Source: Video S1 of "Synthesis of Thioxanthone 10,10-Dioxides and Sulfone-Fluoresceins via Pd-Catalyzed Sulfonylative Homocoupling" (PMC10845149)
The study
The authors synthesise sulfone-bridged relatives of fluorescein, measure their optical properties, attach some to a HaloTag ligand, and test these probes as labels for live-cell confocal and STED microscopy.

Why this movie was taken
It is part of the test labelling in living cells. The cells are human U2OS cells, CRISPR-engineered to stably express vimentin (a cytoskeletal protein that forms intermediate filaments) fused to HaloTag. For live imaging, the paper describes staining with the far-red probe 7a-Halo (500 nM overnight in growth medium), then two 30 min washes. The probe binds HaloTag covalently, so its signal is meant to report vimentin. The movie is a confocal time-lapse with one panel and one channel; the colours appear to show intensity (black, red, yellow, white from low to high), not different markers. No drug or other treatment is mentioned. There are 40 frames; the frame interval is not given in the available text and no clock is printed. Scale bar 1 µm; the field is roughly 8 to 9 µm wide.

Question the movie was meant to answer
What does the probe's signal look like in a living cell, and what, if anything, changes in its pattern, position or brightness over the recording?

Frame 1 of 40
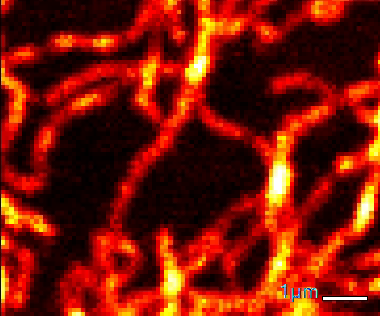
The living U2OS cell holds part of its cytoplasm in a loose vimentin network, reported here by 7a-Halo bound covalently to vimentin-HaloTag. Vimentin proteins pair as coiled coils and assemble into flexible filaments about 10 nm thick, which bend, bundle and help the cytoplasm resist deformation. In other cells, kinesin and dynein move these filaments along microtubules, actin flow also shifts them, and subunits exchange slowly along their length. No treatment is mentioned, so the recording tests whether the probe can follow the network's ordinary motion and keep its signal.

The network is already assembled: curved strands cross, run side by side and appear to branch around openings from about 1 µm to 3 µm wide. These openings are nearly free of signal, so little probe is loose or bound to soluble vimentin; they probably hold cytosol and unlabelled organelles. Strands look roughly 0.3–0.4 µm wide, largely because of optical blur, so each could be one filament or a bundle; in other cells vimentin bundles are loose and only 50–300 nm wide [PMC12989643]. Vimentin signal is strongest at some junctions and short stretches, probably where filaments overlap or bundle, although uneven labelling could contribute. Strands that fade or stop, including the arcs in the close-up, may leave the focal plane rather than end. One frame cannot show movement.

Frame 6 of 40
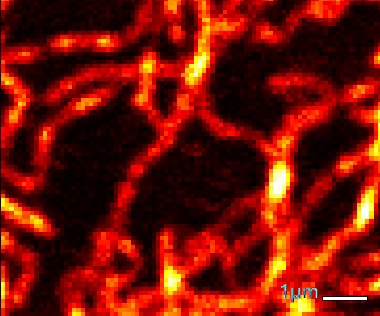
The vimentin network keeps its architecture while individual strands flex within it. The same crossings and openings persist, and the strongest vimentin stretches stay where they were, so filaments are neither visibly assembling nor coming apart over these frames. The clearest change is in the short strand at the outer edge of the close-up: it starts as a smooth curve, then its lower limb tilts away by roughly 0.1 µm, leaving a sharper elbow by frames 5–6. The free-looking arc across the network flattens slightly, by about 0.05 µm, which is near the limit of what this recording can show.

Such small, local changes argue against drift of the whole cell or stage. They fit flexible filaments held at crossings and jostled by thermal motion, motors or neighbouring organelles; in other U2OS cells, vimentin filaments are confined to lateral excursions of about 80 nm over seconds [PMC12127793]. The movie cannot separate these forces, and slight tilting through focus could mimic some bending. Vimentin signal has already fallen by about 7% across the strands while they stay equally sharp, so 7a-Halo is probably bleaching a little rather than leaving focus. Faint traces in the large central opening are too weak to call a new filament.

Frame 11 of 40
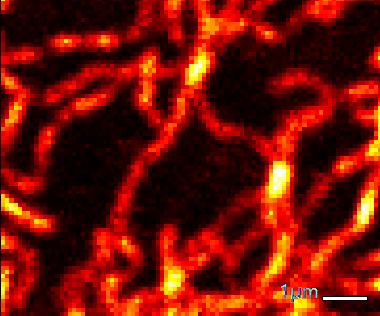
The vimentin network stays in place while its strands keep flexing, and one bend now reverses. The arc that had flattened slightly by frame 6 bows again within two or three frames and stays curved, so its earlier flattening was not steady travel in one direction. Its descending limb also becomes clearer and appears to meet the neighbouring bundle. The arc I called free-looking therefore probably has one end held by the network, although overlap could look the same. The outer strand keeps its elbow, whose tip reaches about 0.1 µm farther at frames 8–9 and then draws back.

This fits flexible filaments bending about held points, pushed by thermal motion or by unseen motors and organelles; tilting into focus could explain part of the arc's clearer limb. The other strands shift by only about a pixel, and the strongest vimentin stretches remain at the same sites, so subunit exchange or sliding, if present, has not visibly remodelled the network. Small patches vary in brightness without a consistent trend, but the strands as a whole are about 9% dimmer than at frame 1, which fits slow bleaching of 7a-Halo.

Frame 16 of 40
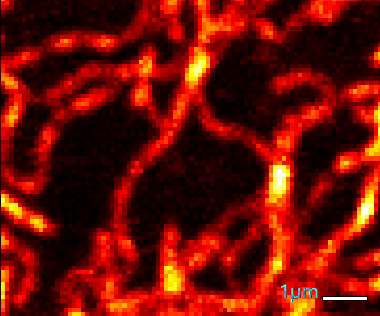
The vimentin network keeps its layout, and the flexing now shows most in a short strand beside the brightest upper junction. Its lower half swings about 0.1 µm away from the junction over frames 14–16, so a nearly straight rod becomes bent, with vimentin signal concentrated in two patches and a dimmer waist between. Its upper end stays nearly in place, which suggests a filament or thin bundle held at the crossing and bending below it. The push probably comes from thermal motion, a motor or an unlabelled organelle. The dim waist could be a dip out of focus, so it is not evidence of severing.

The outer strand's elbow relaxes as its middle draws back by about 0.1 µm, so that sharp bend was elastic and reversible. The long strand bordering the central opening also bows slightly more, and the tip of the upright strand near its lower end has leaned about 0.1 µm toward the opening while its base stays put. A thin diagonal strand to the other side of the brightest bundle looks broken at frame 16, but its signal had already faded and recovered, so focus or noise explains this better than disassembly. The strongest vimentin stretches persist, while strand signal is about 13% below frame 1 and still falling evenly.

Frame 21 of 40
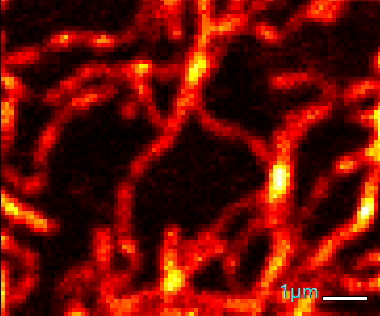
The short strand beside the brightest upper junction now shifts lengthwise and resolves into two vimentin structures. Over frames 17–19 its swinging lower half spreads and dims, leaving a thin limb that runs from the crossing to the main strand and a separate dim spot displaced by about 0.4–0.5 µm; the spot then stays nearly still through frame 21. At the same time its other end, which projected beyond the crossing, withdraws by about 0.15–0.2 µm, and the vimentin signal there falls to about a third of its earlier level. One end retreating as the other advances suggests that one of two overlapping filaments slid through the crossing and peeled away, or tilted in depth. The spot may be its tail or a short detached piece. In other cells, motors carry vimentin filaments along microtubules, but one brief displacement cannot establish transport or severing.

Elsewhere, the outer strand moves about 0.2 µm farther toward the edge of the view, the arc flattens again, and the lower part of the long strand beside the central opening shifts 0.1–0.2 µm toward it. The broken-looking diagonal strand regains continuity before fading once more, which argues against disassembly. The main crossings persist, but 7a-Halo signal is now about 17% below frame 1, probably through bleaching.

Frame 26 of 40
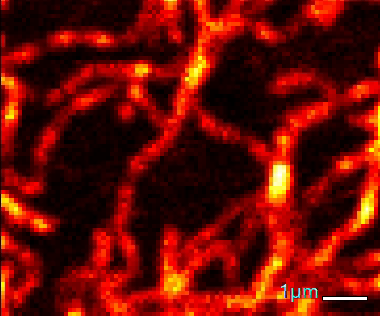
The spot beside the brightest upper junction now looks more like the tail of a tethered filament than a loose fragment. From frame 22, vimentin signal gathers in a patch partway down the neighbouring limb and stays there. A faint bridge from this patch to the spot appears at frames 22, 24 and 25 and weakens between, while the spot moves by only about 0.1 µm. Two filaments probably share the upper limb and diverge below the patch, with the link dipping through focus. This weakens the severing and motor-transport readings, although simple overlap remains possible. The end beyond the crossing does not return, so the earlier shift has lasted.

The strand spanning from the upper junction to the brightest bundle, above the central opening, is losing its sag-and-rise shape: its middle has moved nearly 0.2 µm into the opening since about frame 15, without reversing as the other strands do. Slack may be taken up at one of its ends. Below the opening, a blurred cluster beside the lower junction begins to resolve by frame 26 into a diagonal strand and a separate arch, probably filaments shifting apart or tilting into focus. The arc bows again, another reversal. Major crossings and bright stretches persist, with 7a-Halo signal about 19% below frame 1.

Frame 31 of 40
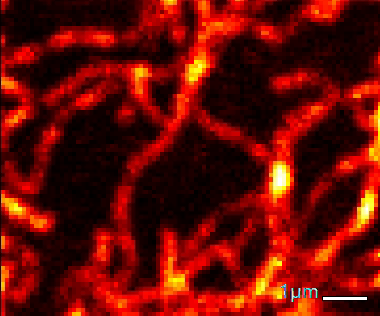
One vimentin strand buckles over this interval, the largest shape change here. The short strand at the outer edge of the close-up, which had an elbow around frames 5–12 and then relaxed outward, is gently curved at frame 26. A large part of the new bend appears by frame 27 and it sharpens through frame 31: its middle moves about 0.3 µm toward the neighbouring arc while the limb below tilts away, forming a clear elbow. The bend returns at nearly the same site, so that point may be a flexible spot or the place where two filaments overlap; vimentin signal there is beginning to thin.

A flexible filament or thin bundle would buckle this way if compressed between attachments or pushed sideways by a motor, actin flow or an unlabelled organelle. The arc's lower limb shifts the same way by only 0.1–0.2 µm, so a shared local push is possible but unproven.

The spot below the upper junction moves only about 0.1 µm, and its link stays too faint to settle whether it is tethered. The diagonal strand and arch are now distinct and major crossings persist. 7a-Halo signal is about 21% below frame 1, and the loss has slowed.

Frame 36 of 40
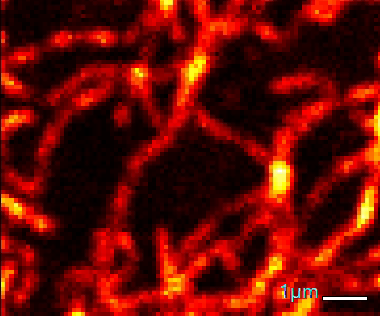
The long vimentin strand beside the central opening is strained and then springs back, the fastest movement here. From frame 31 to 33 its lower limb is pushed about 0.2 µm farther toward the opening, so a kink visible at frame 32 becomes a sharp elbow at frame 33. Between frames 33 and 34 the limb swings back by about 0.3 µm in a single step, straightens, and lies again close to its frame 1 course. A small hook, already present beside its end at frame 1, is left behind with a dim gap between.

A slow displacement followed by a sudden return suggests that the strand was held or pushed at its lower end and then slipped free, its elasticity restoring the earlier shape. Breakage of a link would also fit, but severing of the strand is not needed to explain the gap. The neighbouring upright strand's tip leans back by about 0.1 µm, but it had begun to do so before the release.

The outer elbow I described as one buckled strand now shows two limbs with a dim gap from frame 32, so it may instead have been two filaments meeting. The strand above the central opening straightens further, by nearly 0.1 µm. Major crossings persist, with 7a-Halo signal about 23% below frame 1.

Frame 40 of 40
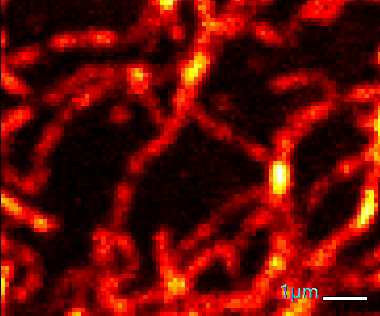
The vimentin network settles after the abrupt recoil at frames 33–34. The long strand beside the central opening stays within about 0.1 µm of its frame 1 course: its lower end touches the small hook again at frames 37–39 and draws away at frame 40. This fits a filament that returned to its original resting shape and makes loose, changing contact with its neighbour, which weakens severing. The spot below the upper junction stays put over these frames, although it has crept about 0.25 µm since frame 21; the creep is too small to tell slow transport from slack in a tethered tail.

The thin diagonal strand is patchier at frame 40, but similar fading has reversed before, so this is no evidence of disassembly. The strand above the central opening is now nearly straight, its middle about 0.3 µm from where it began.

Over the whole recording, a persistent vimentin network allows reversible bending, a few lasting shifts and occasional local jumps. Bright stretches and dark openings persist, and the openings do not brighten, so 7a-Halo follows this motion without obvious release into the cytosol. Its strand signal has fallen by about a quarter, steadily and across the whole field without loss of sharpness, so bleaching is the likeliest cause. With no frame interval, rates cannot be calculated.

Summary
Vimentin filaments form a flexible cytoplasmic network in this U2OS cell, held at crossings and free to bend between them. The network is assembled at frame 1 and keeps its main junctions, strongest stretches and openings through frame 40. Most strands flex reversibly by about 0.1 µm, and one arc bows and flattens repeatedly. Larger changes are local. An outer strand forms an elbow (5–12), relaxes outward by 0.2–0.3 µm (13–20), bends again by about 0.3 µm (26–31) and then shows two limbs with a gap (from 32). Beside the upper junction, a short strand's end withdraws beyond the crossing while its other end swings out as a spot (16–21). The strand bordering the central opening is pushed about 0.3 µm and recoils in one step to its starting course (33–34). Thermal motion, motors, actin flow or organelles could drive these movements; none is visible here.

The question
The 7a-Halo signal appears as continuous or patchy strands with dark spaces between them, as expected for filamentous vimentin with little soluble label (frames 1–40). Position and shape change locally, while the overall pattern persists and the field does not drift. Brightness falls steadily: strand signal is about 9% lower by frame 11, 17% by frame 21 and 26% by frame 40. The loss is spread across the field, strands stay equally sharp and the dark spaces do not brighten, so bleaching is more likely than focus drift or probe release. Display saturation hides some loss in the brightest bundle, so these values are estimates. The movie clearly answers what the signal looks like and that it dims modestly, but only partly answers motion, lacking depth and a frame interval. It has no unlabelled or second-marker control for specificity.

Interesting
1. The long strand beside the central opening behaves as if loaded and released: its lower limb bends toward the opening (20–25), partly relaxes, bends further (31–33) and recoils (34). The upright strand beside it leans and returns on a different schedule, so the two are probably not tightly coupled. Confidence: high for the recoil, low for cause. Test: faster imaging with microtubule and organelle markers, with motor inhibition.

2. A short filament may slide lengthwise through the crossing beside the upper junction (16–21), since one end retreats about 0.15–0.2 µm as the other advances; the resulting spot then creeps about 0.25 µm by frame 40. Tilting in depth could look similar. Confidence: moderate for the linked changes, low for sliding. Test: fast three-dimensional STED, then microtubule depolymerisation or kinesin-1 inhibition.

3. The strand from the upper junction to the brightest bundle straightens gradually (about 15–40), its middle moving about 0.3 µm without clear reversal. In other U2OS cells, vimentin is confined to about 80 nm over seconds, with active forces appearing over minutes [PMC12127793], so this may be slow pulling at an anchored end, for example through plectin. Confidence: high for the motion, low for cause. Test: a timed recording with actin and microtubule labels, and plectin depletion.

